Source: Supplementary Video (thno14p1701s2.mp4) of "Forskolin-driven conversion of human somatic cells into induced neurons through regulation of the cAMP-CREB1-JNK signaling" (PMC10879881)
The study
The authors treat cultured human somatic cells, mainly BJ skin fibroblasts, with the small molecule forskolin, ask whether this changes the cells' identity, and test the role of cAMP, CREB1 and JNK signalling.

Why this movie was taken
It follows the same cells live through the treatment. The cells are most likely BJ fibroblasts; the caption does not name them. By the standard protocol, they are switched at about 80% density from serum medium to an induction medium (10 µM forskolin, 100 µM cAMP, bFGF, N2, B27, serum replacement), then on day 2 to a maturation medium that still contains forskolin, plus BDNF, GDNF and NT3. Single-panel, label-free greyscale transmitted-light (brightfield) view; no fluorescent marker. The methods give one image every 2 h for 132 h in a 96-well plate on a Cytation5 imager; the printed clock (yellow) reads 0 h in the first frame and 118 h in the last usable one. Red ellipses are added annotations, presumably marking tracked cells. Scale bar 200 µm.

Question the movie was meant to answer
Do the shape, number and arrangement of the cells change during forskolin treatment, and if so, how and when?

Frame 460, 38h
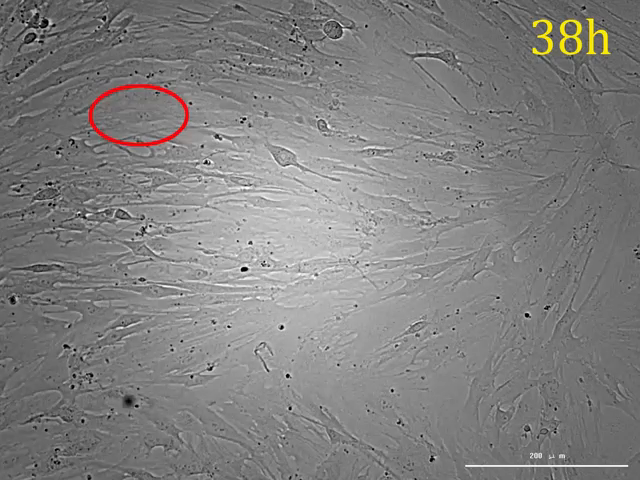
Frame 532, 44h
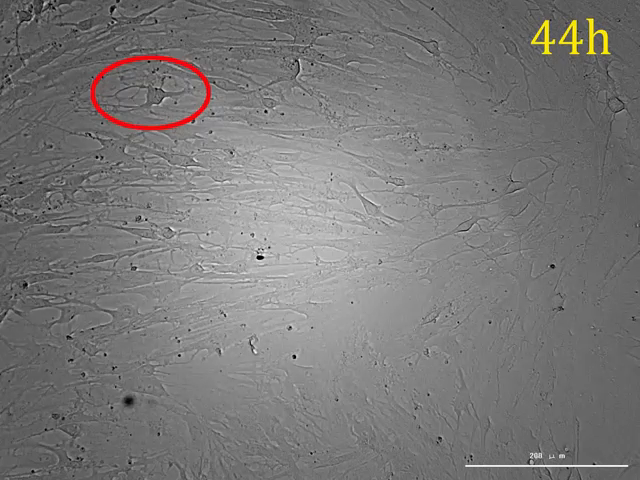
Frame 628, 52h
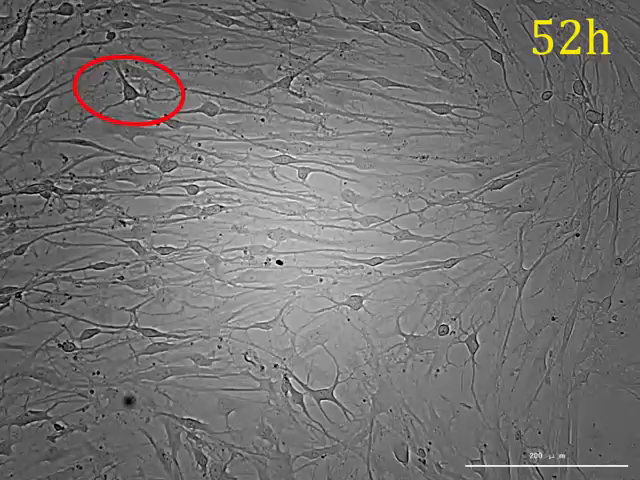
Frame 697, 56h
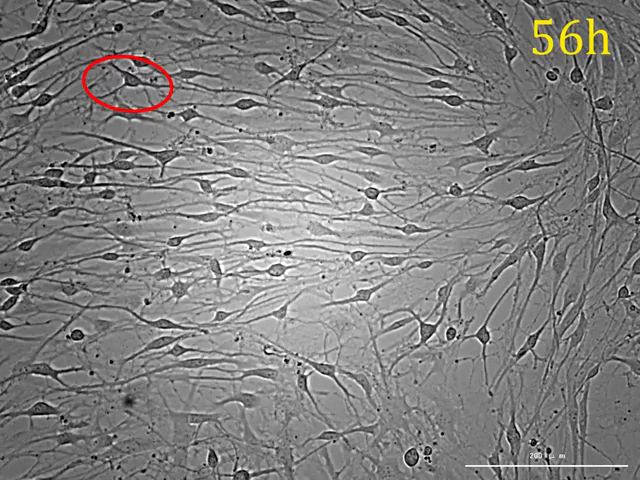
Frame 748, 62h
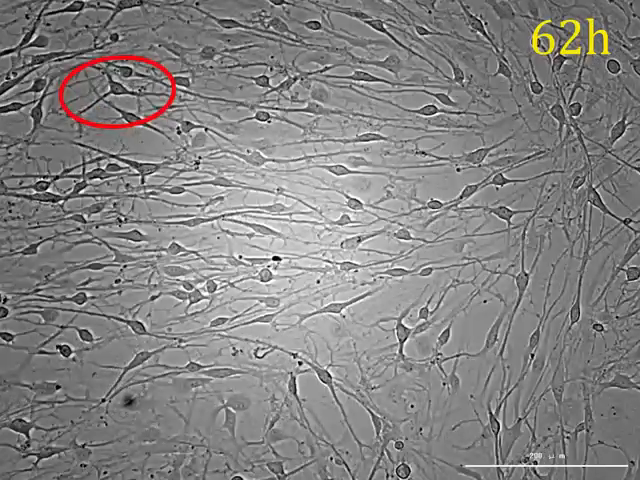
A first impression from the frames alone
A delayed, population-wide switch to compact bodies begins near 46h and is mostly complete by 56h. Seen: most cells are flat until 40-44h, compact bodies are common at 46-50h, and most cells have them by 56h. Established: forskolin can reshape other cells within about an hour. Inference: a slow licence such as transcription, cell-cycle exit, density or depletion of adhesion proteins may be needed before low tension changes shape. Image contrast also jumps between 44h and 46h, near the scheduled day 2 medium change, so a brief medium or plate-handling effect is a serious rival. Compact cells at 38-44h show that a few responded earlier.

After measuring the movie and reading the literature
Fibroblasts turn compact together about two days in
In this one film, flat skin cells stay mostly flat for about 40 hours and then many pull into small bodies with thin arms between about 42 and 56 hours; the cause of the wait was not tested, and an unrecorded medium change may set it.

No cause could be tested: there is one well, no control and no published medium times. What follows separates what is seen from what is guessed.

Seen: for about forty hours the fibroblasts migrate, fill the field and align, with few compact cells. Many then draw into small dark bodies with thin processes. I counted such bodies once, by eye, in shuffled unlabelled crops. The centre window holds 0-1 up to 34 h, 3 at 44 h, 8 at 46 h, 16 at 50 h and 25 at 56 h. The logistic midpoint is 49.1 h, with 10-90% limits of 42-56 h. Left and right windows rise too, with midpoints of 48.5 and 52.9 h, the right one unevenly. So 3 of 3 windows agree, but I did not count the fraction of all cells. The one cell followed goes from flat to stellate between 40 and 44 h; other cells' speeds were not measured.

Focus sharpens the jump but does not make it. The 44 h image is soft and 46-50 h is haloed. Yet well-contrasted 16-26 h images have 0-1 bodies in the centre window, and 52-54 h images with little halo have 19-24.

Guessed: the reader proposed a slow licence. The brightness record offers a rival. The field darkens between 40 and 42 h, ending a slow climb, and again at 78-80 h, as a two-daily medium renewal might do. Counts are clearly up 4 h after the first darker image. Two measurements speak against this rival: the field does not shift at either drop, though it shifts about 29 and 50 px elsewhere, and debris is retained as well as usual. A few cells are also compact before 40 h, and Figure 1B calls a partly converted state day 2. I therefore give it 40%, the licence 30% and a density gate 18%.

What keeps the rival ahead is the paper itself. It reports bipolar cells at 24-36 h, and Figure S1A shows compact bodies at 12 h and widely by 24-36 h, although with one image per time. Counted from 41 h, this well's midpoint would be about 8 h, like the 8-24 h response of forskolin-treated umbilical mesenchymal cells. A sparse start could equally delay it.

The switch itself is already in the source paper and a follow-up. What is left is one well's two-hourly curve and its mismatch with the stated timing. The imaging log, and wells renewed at different times with and without forskolin, would decide.

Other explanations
None of these was tested directly.
1. Slow cell-intrinsic licence (transcription, cell-cycle exit, adhesion-protein loss) after true dosing at 0 h: about 30%. For: sigmoid onset, a few early responders, no shift or wash at 40-42 h, Fig. 1B D2 timing, and the paper's cell-cycle 'preparatory' state. Against: the paper's own 12-36 h images convert sooner. No inhibitor data at these times.
2. Density/confluence gate: about 18%. For: the field goes from gappy at 0 h to a near-confluent aligned sheet by about 26-40 h; the protocol asks for 80% density first; Fig. S1A cells look confluent at 0 h and respond by 12 h. Against: the right-hand area looks covered by 26-34 h yet does not switch first. Density was not measured.
3. Maturation-medium factors rather than forskolin: about 8%. For: timing near day 2. Against: the paper places the morphology before day 2.
4. Focus/contrast artefact: under 3% for the switch; it does sharpen the 44->46 h jump.
5. Death or rounding only: unlikely; bodies keep long processes and centre counts are 25-32 at 56-78 h.

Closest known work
Nearest opened: PMC10879881 (source; passages, figures and supplement legends): same switch, coarse timing, earlier onset than this movie; no time-course count. What is left as new is only the 2 h count curve in one well and its mismatch with 24-36 h.
PMC13605807 (passages opened): BJ cells, same protocol, bipolar at 24-36 h, marked by days 2-3; D0/2/5 images only.
PMC5125369 (passages opened): human umbilical mesenchymal cells in forskolin+IBMX, cell bodies by 8 h, neuron-like by 24 h; faster, other cell type.
PMC6393535 (passages opened): 10 uM forskolin+IBMX gives mesenchymal cells a transient 12-24 h neuron-like shape, independent of NRSF; here compact cells persist to 118 h, in different medium.
PMC3510439 (passages opened; abstract): rapid PKA/RhoA shape change in LNCaP cells without new protein synthesis.
PMC7603706 (passages opened): IMR-90 fibroblasts, cocktail including forskolin, compact bodies after 6-8 days; slower.
PMC4672381 (search abstract only): G1 arrest and p53 suppression raise fibroblast-to-neuron conversion by transcription factors.

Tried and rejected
Automatic blob counts: rejected because they follow focus (241-568 between 4 and 44 h with almost no bodies visible). Particle matching to detect a wash: 3-24% retained per interval, weak, and 0.18 at 40-42 h gives no sign of one; this goes against the medium-change reading. Registration for plate reseating: no clear shift at 40-42 or 78-80 h, but about 29 px at 0->2 h and 50 px at 114->116 h; this also goes against it. Illumination centre: moves only a few px. Left-first ordering: left midpoint 48.5 vs right 52.9 h, errors overlap and focus differs; not supported.

